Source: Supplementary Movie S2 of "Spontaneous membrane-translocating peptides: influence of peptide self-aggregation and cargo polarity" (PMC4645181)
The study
The authors attach small fluorescent dyes to a short synthetic peptide, TM9 (PLIYLRLLR-G-C), add it to living cultured cells, and use confocal imaging to test whether and how it gets inside.

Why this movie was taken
It tests whether glycosaminoglycans (GAGs), sugar chains of the cell-surface coat, matter for the peptide's behaviour. The cells are PgsA-745, a line derived from Chinese hamster ovary CHO-K1 cells that makes no GAGs because it lacks xylosyltransferase. They receive 10 µM TM9 carrying ATTO 425, and the peptide solution is not washed away before imaging. The single grey channel is ATTO 425 fluorescence (excited at 405 nm, collected at 450–550 nm); this dye is brighter in apolar, lipid-rich surroundings than in water. One panel, live confocal time-lapse, 63x water objective, chamber at 37 °C. No clock or scale bar is visible in the first and last frames; the frame interval is not stated. The movie is identified from its caption number and file order.

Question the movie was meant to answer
In cells without GAGs, how does the peptide's fluorescence change over time, where in each cell, and in how many of the cells?

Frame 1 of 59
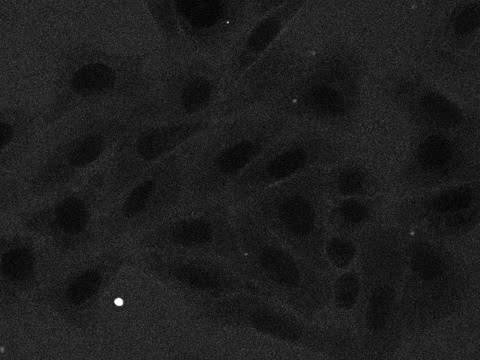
The cells, GAG-deficient PgsA-745 fibroblast-like cells spread on the dish, are so far keeping the TM9 peptide out. Cells of this lineage normally carry heparan and chondroitin sulfate on surface proteoglycans; without xylosyltransferase the first xylose is never added to the core protein, so these sulfated chains are missing. In other work, cationic peptides often gather on such chains and are then endocytosed or cross the membrane. TM9 has only two arginines among mostly hydrophobic residues, so it could instead bind the lipid bilayer directly. The experiment asks whether it can bind and enter without GAGs, and because ATTO 425 brightens in apolar surroundings, a rise in signal could mean lipid contact as well as accumulation.

At this moment the unwashed peptide makes the medium dimly fluorescent, and the cells appear as darker shapes within it. The darkest ovals are probably the nuclei and thick cell centres; the thin spread cytoplasm around them is only slightly darker than the medium, perhaps because the optical section there includes some medium. Faint lines along a few cell borders may be peptide at the membrane or in narrow gaps between cells. No cell is filled. The intense round spot lies beside a cell and is probably aggregated peptide or debris, and the few small specks cannot be assigned to endosomes.

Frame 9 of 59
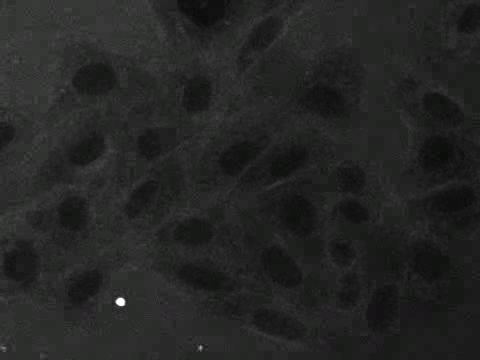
Peptide in the medium accounts for most of the early brightening, and only a few cells yet show gain of their own. Over the first five frames the signal climbs together in most cell-free gaps, the cytoplasm and even the dark nuclei, as expected if dye-labelled peptide is still spreading through the medium or the focal plane is settling. It then levels off in the cytoplasm, while several gaps dim slightly, so the cytoplasm draws closer to the medium. The nuclei stay darkest and now stand out as crisp ovals, which supports the earlier reading of the darkest shapes as nuclei.

The likeliest true cell signal is a faint crescent that one cell develops against its nucleus, and a rise in one cell at the edge of the group that slightly exceeds the general one. TM9 is probably partitioning into lipid there, where ATTO 425 would brighten. Thin cell borders are slightly clearer, consistent with membrane binding, though peptide between neighbours would look similar. The few faint dots are too scarce to show endocytosis. No cell fills abruptly, which argues against gross membrane rupture so far.

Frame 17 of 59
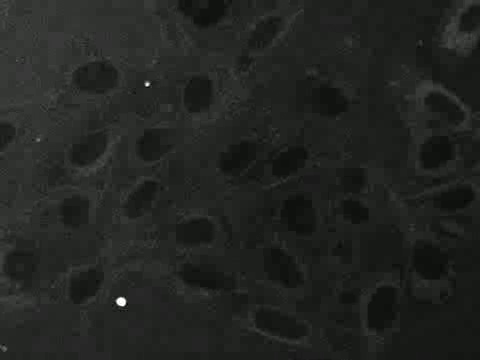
Some GAG-deficient cells now clearly hold more TM9 signal than their neighbours, so the missing sugar chains do not block the peptide from associating with them. The signal rises first in cells at one edge of the group. One gains a bright cytoplasmic patch beside its nucleus, and its neighbour develops a crescent that thickens into a rim along the nucleus. The earlier crescent elsewhere in the group is clearer too, and about half of the roughly thirty cells show thinner rims, while crowded central cells mostly lack them. All nuclei stay dark.

The perinuclear position suggests that peptide has crossed into these cells and is lighting up ATTO 425 in internal membranes, probably the ER and nuclear envelope. Plasma membrane closely draped over the nucleus could look similar. The signal is mostly continuous rather than dotted, giving little support for endosomes.

Cytoplasm on average holds or rises slightly while most gaps dim, so part of the new contrast comes from darker medium. That dimming is gradual at first, perhaps from peptide depletion, bleaching or a focus change, and ends in one step when compression refreshes. The edge cells keep brightening afterwards. In two small central-right cells and one cell at the opposite side the dark nuclear profile shrinks, so they are probably changing shape or leaving the optical section.

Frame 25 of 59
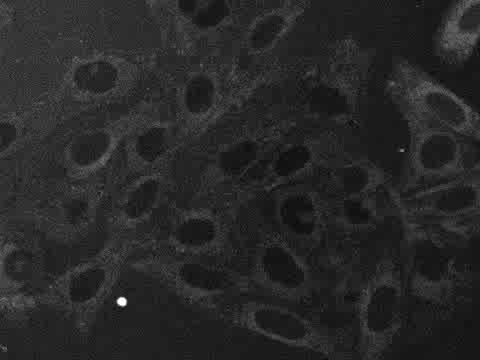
TM9 now associates with nearly all of these GAG-deficient cells, and their cytoplasm outshines most of the cell-free gaps, so the signal is more than medium seen through thin cells. The open area beyond one cell at the opposite edge of the group is an exception: it stays hazy and nearly as bright as the adjoining cytoplasm. The first edge cells still lead; their perinuclear rims spread outward into the surrounding cytoplasm. Fainter halos appear around most nuclei across the group, though a few central cells lag. These halos look sudden in the last frame because compression has just refreshed, but nearly two thirds of the average perinuclear rise came gradually before that.

The graded, uneven rise suggests that peptide is loading internal membranes at different rates in different cells, probably the ER, rather than bursting in through ruptured membranes. Continuous, mesh-like signal with few dots still gives little support for endosomes. Nuclei remain darker than cytoplasm, but those of the edge cells have brightened past the darker gaps, perhaps from a little diffusible peptide or out-of-focus light.

One cell on the side away from the leading edge has almost lost its dark nuclear oval, which was crisp at the start. The cell is probably rounding or shifting so that the section now passes beside its nucleus.

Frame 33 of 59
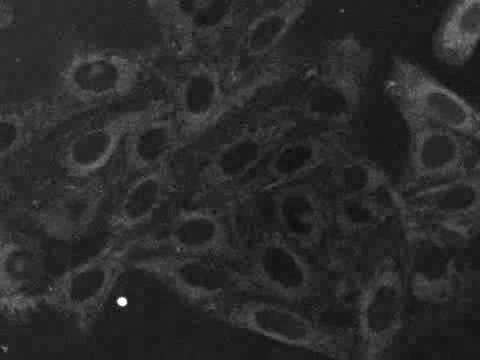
The GAG-deficient cells keep loading TM9 gradually, with no cell flooding abruptly. Cells at the leading edge remain brightest. At the opposite edge, one cell's perinuclear ring has broadened into a wide cytoplasmic zone, and its neighbour's crescent now extends into the adjoining cytoplasm. The central laggards have gained faint halos too, so nearly every cell now shows some signal, at very different levels.

Most cell-free gaps stay dark as the cytoplasm brightens, and the one hazy open area dims, which favours peptide accumulating in cell membranes where ATTO 425 lights up. The texture is still mostly continuous, which fits ER and nuclear envelope better than endosomes, though the optical section cannot exclude some plasma membrane signal.

Nuclei remain dimmer than the cytoplasm but are no longer simply dark: their signal rises along with it, and well over a third now outshine the darker gaps. Because the nuclear rise is a fairly constant share of the cytoplasmic rise, light from membrane above and below the nucleus could explain it as well as peptide entering the nucleus. A pale patch within the opposite-edge cell's nucleus, faintly present before, is clearer, and another cell beyond it has a similar one. These could be nucleoli binding a little arginine-bearing peptide, or folds of the nuclear envelope; the movie cannot separate these.

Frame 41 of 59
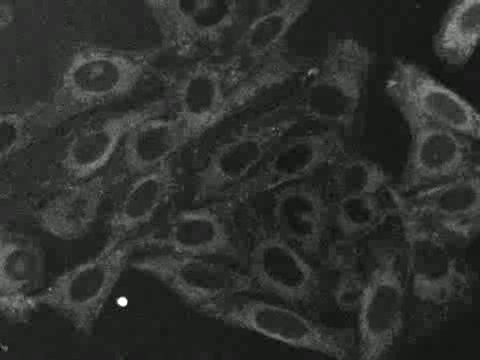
The GAG-deficient cells continue to load TM9 gradually, slightly faster per frame than before, and the laggards are gaining too. Two small cells toward the leading side, previously hazy, gain clearer partial rings around their nuclei, while the opposite-edge cell's cytoplasm brightens further. A cell near it fills with grainy signal and shows no clear nucleus, although its nucleus was a crisp oval early on. It also draws away from its neighbours, leaving a dark gap, so it has probably rounded or shifted and the section now passes through its cytoplasm. The gaps remain dark, and the edge-to-centre difference persists; crowded cells may simply expose less membrane to the peptide, though cell thickness and focus could contribute.

This rise fits continued partitioning into internal membranes, with no sign of overall saturation or sudden leakage. Moving specks appear briefly and vanish, so they are more likely drifting aggregates than endosomes.

The opposite-edge cell's nucleus keeps its pale patch, and a small spot now shows within a nucleus near the leading edge. Their persistence makes nucleoli somewhat more plausible, but envelope folds remain possible. Nuclei keep brightening, and about three quarters now exceed the darker gaps while staying dimmer than their own cytoplasm.

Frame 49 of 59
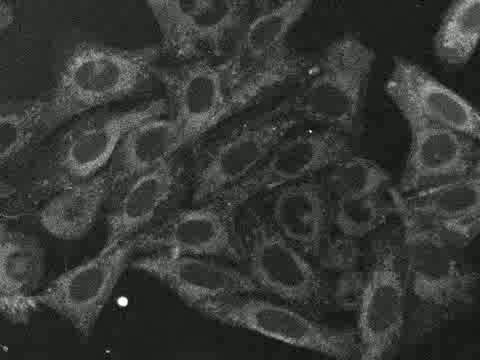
The GAG-deficient cells keep accumulating TM9 with no slowing, and no cell floods or bursts. The opposite-edge cell's cytoplasm continues to brighten around its nucleus and its neighbour's perinuclear crescent strengthens, while most cell-free gaps stay dark. The sharper, grainier texture of the last frame comes from a compression refresh, so it is not a burst of uptake and does not by itself reveal vesicles; most of the brightening came gradually before it. The very first edge cell is the exception to the general pace: it still brightens, but by less per frame than at the start of its rise.

The signal still fits peptide partitioning into ER and nuclear envelope. The frayed bright margin of one cell near the opposite edge is probably plasma membrane in fine protrusions, so surface binding also contributes. One bright dot appears within a frame or two at the border of a central cell and then stays in place. Its sudden arrival suggests an aggregate landing on the surface better than an endosome forming there.

The pale patch in the opposite-edge nucleus now reaches toward its rim, and a central nucleus keeps an inward notch joined to its rim. An envelope fold could explain both, though a nucleolus remains possible for the patch. Nuclei brighten in crowded and edge cells alike, and almost all now exceed the darker gaps, through out-of-focus membrane, peptide in the nucleus, or both.

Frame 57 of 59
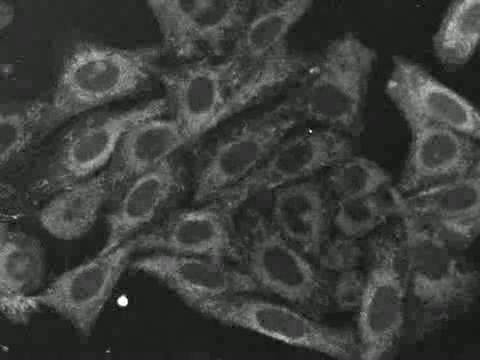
The GAG-deficient cells are loading TM9 as fast as at any stage as the recording nears its end. Cytoplasm around nearly every nucleus brightens, by about a tenth on average, while most cell-free gaps stay constant, so the gain belongs to the cells. The opposite-edge cell gains most and almost catches up with the leaders, whereas the very first edge cell adds little and may be nearing its limit. The upper of the two small laggards now has a more complete perinuclear ring. Nearly every cell in view carries signal, but edge cells still outshine the crowded centre, so missing GAGs leave association possible and cells differ in how much they take up. Without GAG-bearing cells here, any effect on rate remains unknown.

The signal stays continuous around nuclei, as expected if ATTO 425 is lighting up ER and nuclear envelope. No cell blebs or floods, which argues against gross membrane damage. The dot at the central cell border has not moved, as expected of a stuck aggregate.

The opposite-edge nuclear patch is again compact but lies against the nuclear rim, so nucleolus and envelope fold remain equally open. Nuclei still hold less signal than cytoplasm, though they too keep rising.

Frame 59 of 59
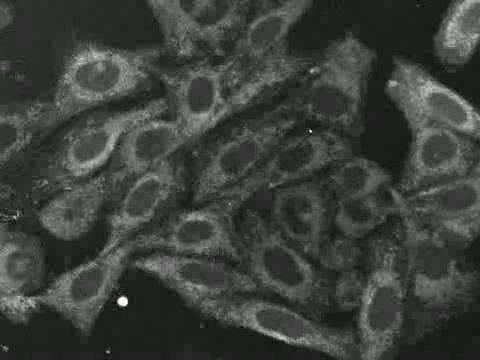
The GAG-deficient cells are still taking on TM9 signal in these last two frames: the perinuclear cytoplasm rises by about three percent on average, the same pace per frame as just before, in edge and central cells alike. The recording therefore ends before the group as a whole reaches a plateau. A speck beside the large extracellular aggregate and another below a central cell's nucleus appear for one frame and vanish, as drifting peptide particles would; the dot at the central cell border stays put.

Across the movie, signal rises gradually in nearly every cell, strongest around the nucleus, so TM9 can associate with cells without GAGs and probably enters them. ATTO 425's sensitivity to lipid means the brightness cannot be read directly as the amount taken up.

Nuclei stay dimmer than cytoplasm but also rise over these frames and are brighter than most cell-free gaps, so some peptide may have reached the nucleoplasm. Their gain follows the cytoplasm in a fairly fixed proportion, so out-of-focus membrane remains a sufficient explanation.

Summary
TM9 is a mostly hydrophobic peptide with two arginines, so it could bind lipid bilayers directly rather than docking on sulfated sugar chains. At frame 1 the GAG-deficient cells exclude it and appear darker than the peptide-containing medium. A general brightening over the first five frames includes the medium and is mostly not uptake. By frame 17 a few cells at one edge are conspicuous and about half show thin perinuclear rims. By frame 25 nearly all carry signal above most cell-free gaps. Loading then continues to frame 59 without slowing overall: the average perinuclear rise per frame grows from about 0.7 grey levels (frames 13–24) to 1.2 (frames 49–59), while most gaps stay constant. Crowded central cells lag. Some apparent steps come from compression, but the contrast reversal between cells and gaps is robust.

The signal is mostly continuous and perinuclear, so peptide has probably crossed the plasma membrane and reached ER and nuclear envelope, where ATTO 425 brightens. Few stable dots appear, giving little support for endosomal uptake without excluding it. No cell visibly blebs or floods; two other movies of this study do contain abrupt local filling, although their conditions and frame intervals are not given here. The frame interval is unknown, so no rates in time can be given.

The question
In cells without GAGs, fluorescence rises gradually from none distinguishable above the medium (frame 1), through rims in about half of the cells (frame 17), to signal in nearly all of the roughly thirty cells (frames 25–59), at unequal levels. It is strongest in perinuclear cytoplasm and weaker toward the cell margins. Nuclei stay dimmer than cytoplasm but rise with it: few exceed the darker gaps at frame 25, about three quarters at frame 41 and almost all by frame 49.

The movie answers where, when and how many clearly in descriptive terms. The group has not reached a plateau at the end, though the first edge cell slows. Whether GAGs matter is answered only partly: they are not required for association and probably not for entry, but without GAG-bearing cells here, an effect on rate or amount cannot be judged. In other work, penetratin entered this GAG-deficient line as well as wild-type cells at 1 µM but less well at 10 µM [PMC3167814], so such an effect can depend on dose.

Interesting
First, edge cells load earlier and more brightly than crowded central cells (frames 17–59), and the leaders differ: the first edge cell slows while a cell at the opposite edge speeds up and nearly matches it. Crowding may limit exposed membrane or local peptide supply; cell thickness and focus could contribute. In mesothelial cells, higher density lowered uptake of a different, endocytosed peptide [PMC3882240]. I am moderately confident of the pattern, less of the cause. Compare sparse and confluent cultures using z-stacks.

Second, most gaps first brighten (frames 1–5), then dim gradually and in one compression step, mostly by frame 17, before most of the cell loading; one open area stays hazier throughout. Cells or plastic may deplete free peptide, the dye may bleach, or focus may shift. Since cells keep loading afterwards, the dimming does not mean that peptide has run out. Confidence is low to moderate. Measure medium fluorescence from uncompressed data, with cell-free and unilluminated controls.

Third, nuclei brighten throughout at about half the pace of the brightest surrounding cytoplasm, and a few hold pale spots (frames 33–59). Some arginine-bearing peptide may reach the nucleoplasm and RNA-rich nucleoli, but the fixed proportion fits out-of-focus membrane equally well, and one spot lies against the nuclear rim like a fold. Confidence is low. Image z-stacks with nucleolar and lamin markers, and repeat with a dye insensitive to polarity.

